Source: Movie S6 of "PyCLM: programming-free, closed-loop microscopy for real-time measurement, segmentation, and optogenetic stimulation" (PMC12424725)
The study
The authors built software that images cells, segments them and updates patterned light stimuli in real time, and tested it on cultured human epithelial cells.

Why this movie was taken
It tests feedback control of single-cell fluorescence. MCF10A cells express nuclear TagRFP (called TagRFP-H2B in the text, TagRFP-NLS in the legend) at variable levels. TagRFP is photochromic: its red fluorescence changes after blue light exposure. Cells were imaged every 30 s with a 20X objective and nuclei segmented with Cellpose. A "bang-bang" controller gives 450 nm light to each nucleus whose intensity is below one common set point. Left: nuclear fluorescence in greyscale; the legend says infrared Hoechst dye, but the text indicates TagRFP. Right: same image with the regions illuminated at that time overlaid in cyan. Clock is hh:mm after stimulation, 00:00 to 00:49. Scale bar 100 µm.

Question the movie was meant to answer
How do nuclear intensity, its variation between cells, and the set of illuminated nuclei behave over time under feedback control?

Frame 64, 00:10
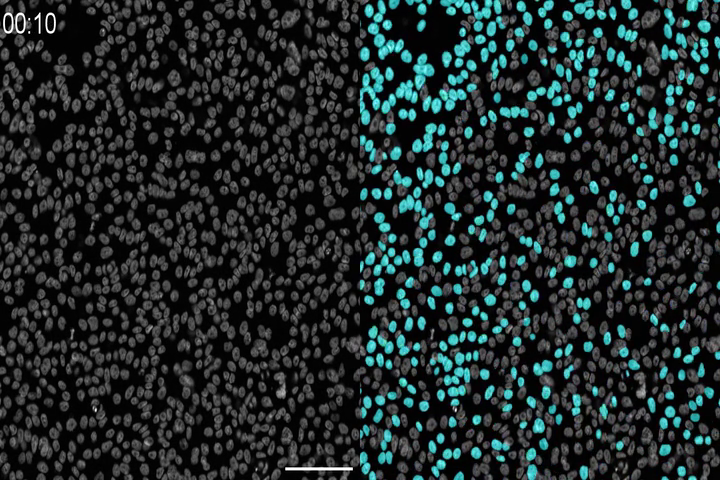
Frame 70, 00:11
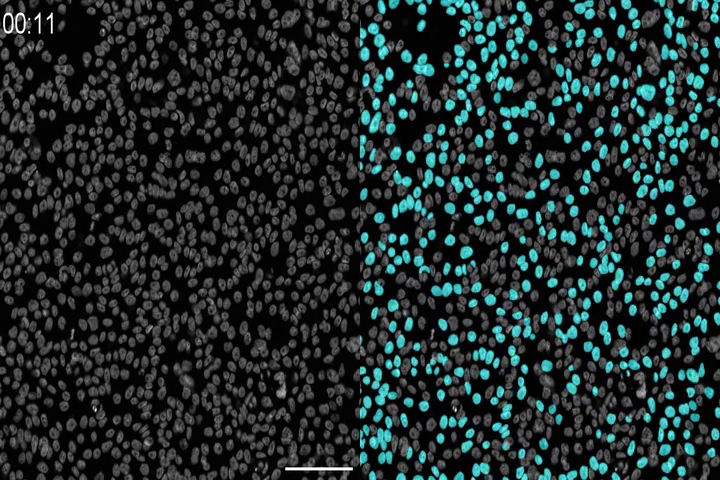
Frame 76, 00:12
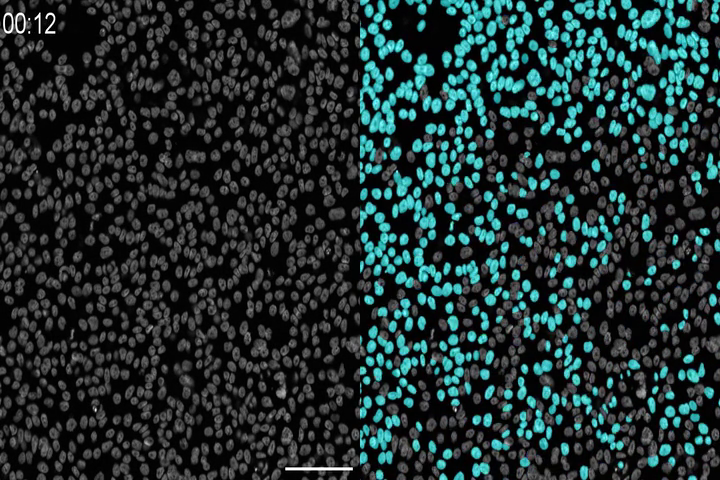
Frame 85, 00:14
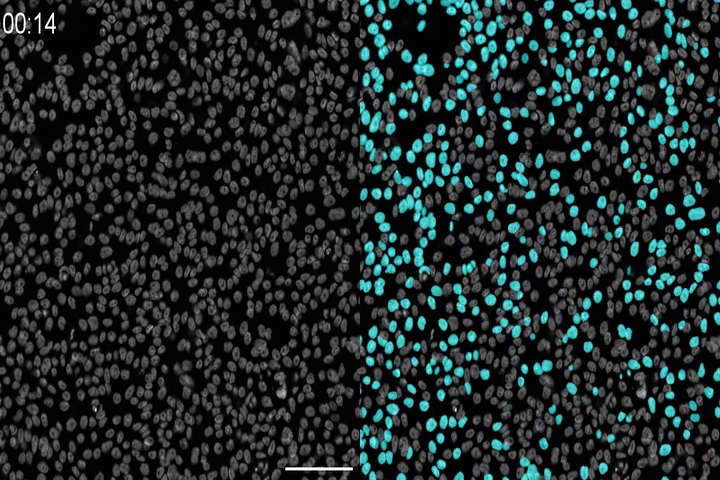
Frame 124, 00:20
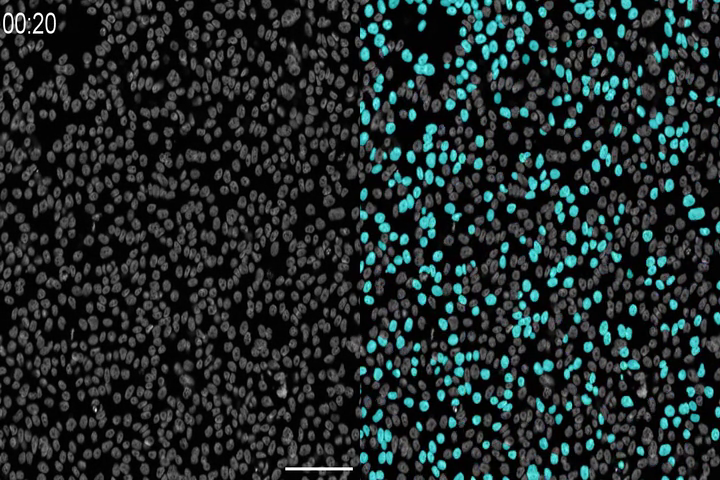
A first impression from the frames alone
Undosed nuclei fade far more slowly than in darkness, so neighbours' light may be sustaining them. From measurements in my notes: undosed nuclei lose about 0.6% per update here but about 3-4% in full darkness in the companion movie, and they fade least where more neighbours are dosed. Inference: scattered 450 nm light could partly refill their bright-state TagRFP. The single-cell doses would then be coupled optically, and the long coasting times would not report intrinsic relaxation. Different light settings, focus drift or selection of nuclei near threshold could also contribute.

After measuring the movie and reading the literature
Unlit nuclei fade slowly; neighbour light partial
Nuclei the controller leaves unlit fade about two to three times more slowly than nuclei of the same field in darkness; being closer to their resting brightness and having lit near neighbours each account for part of this, and 0.6-1.0% per update remains unexplained even with few lit neighbours.

In this experiment blue light brightens a nuclear TagRFP marker, which relaxes in darkness. A controller lights each nucleus below one set point. The first reader saw unlit nuclei fade far more slowly than in the dark phases of the companion movie and proposed that scattered light from lit neighbours sustains them.

Some needed tests cannot be run: there is no dark interval within this movie and no map of the projected light. The cause is therefore inferred.

The slow fade is real in the one field where it can be tested. Both movies show the same nuclei at the same display scale. Strictly unlit nuclei lose 1.12% per update (17,605 nucleus-updates); dark phases give 3.2-4.0%. The reader's 0.6% appears only early or when the delayed mask is ignored (the second point is inference).

Two things account for part of the difference. Nuclei near their own starting brightness fade slowly: with few lit neighbours, from 0.59% at fold 0.8-1.1 to 2.32% at fold 1.7-2.3, and a common set point tends to leave such nuclei unlit, as Fig. S2B implies. Lit near neighbours also slow the fade: core pixels go from 1.66% to 1.25% across quintiles of nearby lit area, and the effect survives resampling of 754 tracks, but only at 8-14 um (1.21+/-0.32).

Neither is enough. At each nucleus's own dark-phase brightness the rate is 1.71% (4,021), or 2.07% with few lit neighbours (483), against 2.7-3.1% in darkness. At equal fold the well-populated bins also remain slower than dark. Uniform stray light, light history or imperfect matching could fill the remainder. Recent dosing goes with faster, not slower, fade, and never-lit nuclei give an ambiguous answer.

Whether the neighbour term is light is also untested. For light: the same masks over dark frames give no positive effect, and fluorescence haze vanishes within 2 px. Against: it shrinks at core pixels, is weak at core in early frames, and its direction is mainly from below here but up and right in Movie S7. Alignment of brightening with masks hints at a one-pixel offset.

So the interpretation is partly supported: close neighbours may be weakly coupled, but sheet-wide scatter is not shown and neighbour light alone does not explain the slow fade. Bleed-through between neighbouring cells is a recognised caution (PMC11612157). A fluorescent slide and isolated lit nuclei would decide.

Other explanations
1. Neighbour light as main cause (about 15%). For: matched contrast -2.07 against -1.21 (483 and 173); S5 placebo not positive; S7 whole-nucleus fade slows with lit area in 4 of 5 fold bins (2.3-3 flat). Against: nuclei with few lit neighbours remain slower than darkness; no effect at 14-30 um.
2. Ordinary relaxation plus selection as main cause (about 25%). For: fold dependence, Fig. 4B tail, Fig. S2B. Against: at equal fold S6 is still slower, -1.91 and -2.32 against about -3.1; own-brightness matching recovers little.
3. Uniform stray blue light (about 20% as the main remainder). For: never-lit nuclei rose 5-7% in S6 (5 nuclei) and 7-10% by updates 3-5 in S7 (169-171), whatever the local lit area. Against: S7 fell back to 1.007 at update 8; late S6 correlation with total lit area 0.14 (early 0.87 is confounded with time). S7 focus or lamp change is equally likely.
4. Fluorescence bleed or segmentation at edges. For: core pixels cut the effect by a third; in updates 2-13 only 'below' survives at core, 0.59+/-0.27. Against: haze is at background by 2 px; late core effect persists.
5. Pattern offset about 1 px (1.5 um). For: correlation peaks at dy -1 or 0, below-neighbours strongest. Against: S7 directions differ; full-field S5 also shows a vertical gradient.
6. Light history. Sola is 100 for global cycling, 30 for feedback; 545 nm imaging identical. Against slow accumulation: more recent dosing goes with faster fade (-3.47+/-0.20).

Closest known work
Nearest opened: PMC11612157 (uPatternScope; passage read): single-cell targeting in confluent culture may need tuning to minimise illumination bleed-through between neighbouring cells; same kind of effect. Left as new: only a rough size and range in this set-up, unproven as light. PMC7160135 (stagRFP; passages read): TagRFP photoactivates with blue-shifted excitation, described there as irreversible; no neighbours or dark fade. PMC12424725 (source, opened): dark fade and lit time against initial intensity; not unlit fade or spill. Six searches made.

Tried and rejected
Withdrawn: my first draft said selection explains most of the gap; the own-brightness match (-1.45 to -1.71 against -2.7 to -3.1) does not support that. An S6 fold computed from S5 positions also stayed slow, -1.2 to -1.5 at fold 1.6-4; nuclei moved between movies, so both matches are imperfect. Never-lit nuclei: 5 in S6, common brightness wobble in S7. First S7 script failed on syntax and was rerun. Sub-nuclear gradients not clean because S5 shows one too. Regression to the mean at threshold would exaggerate, not slow, unlit fade. Negative far-ring terms warn that not every coefficient is light. Only a check resamples by track; other SEs treat repeats as independent and are too small.

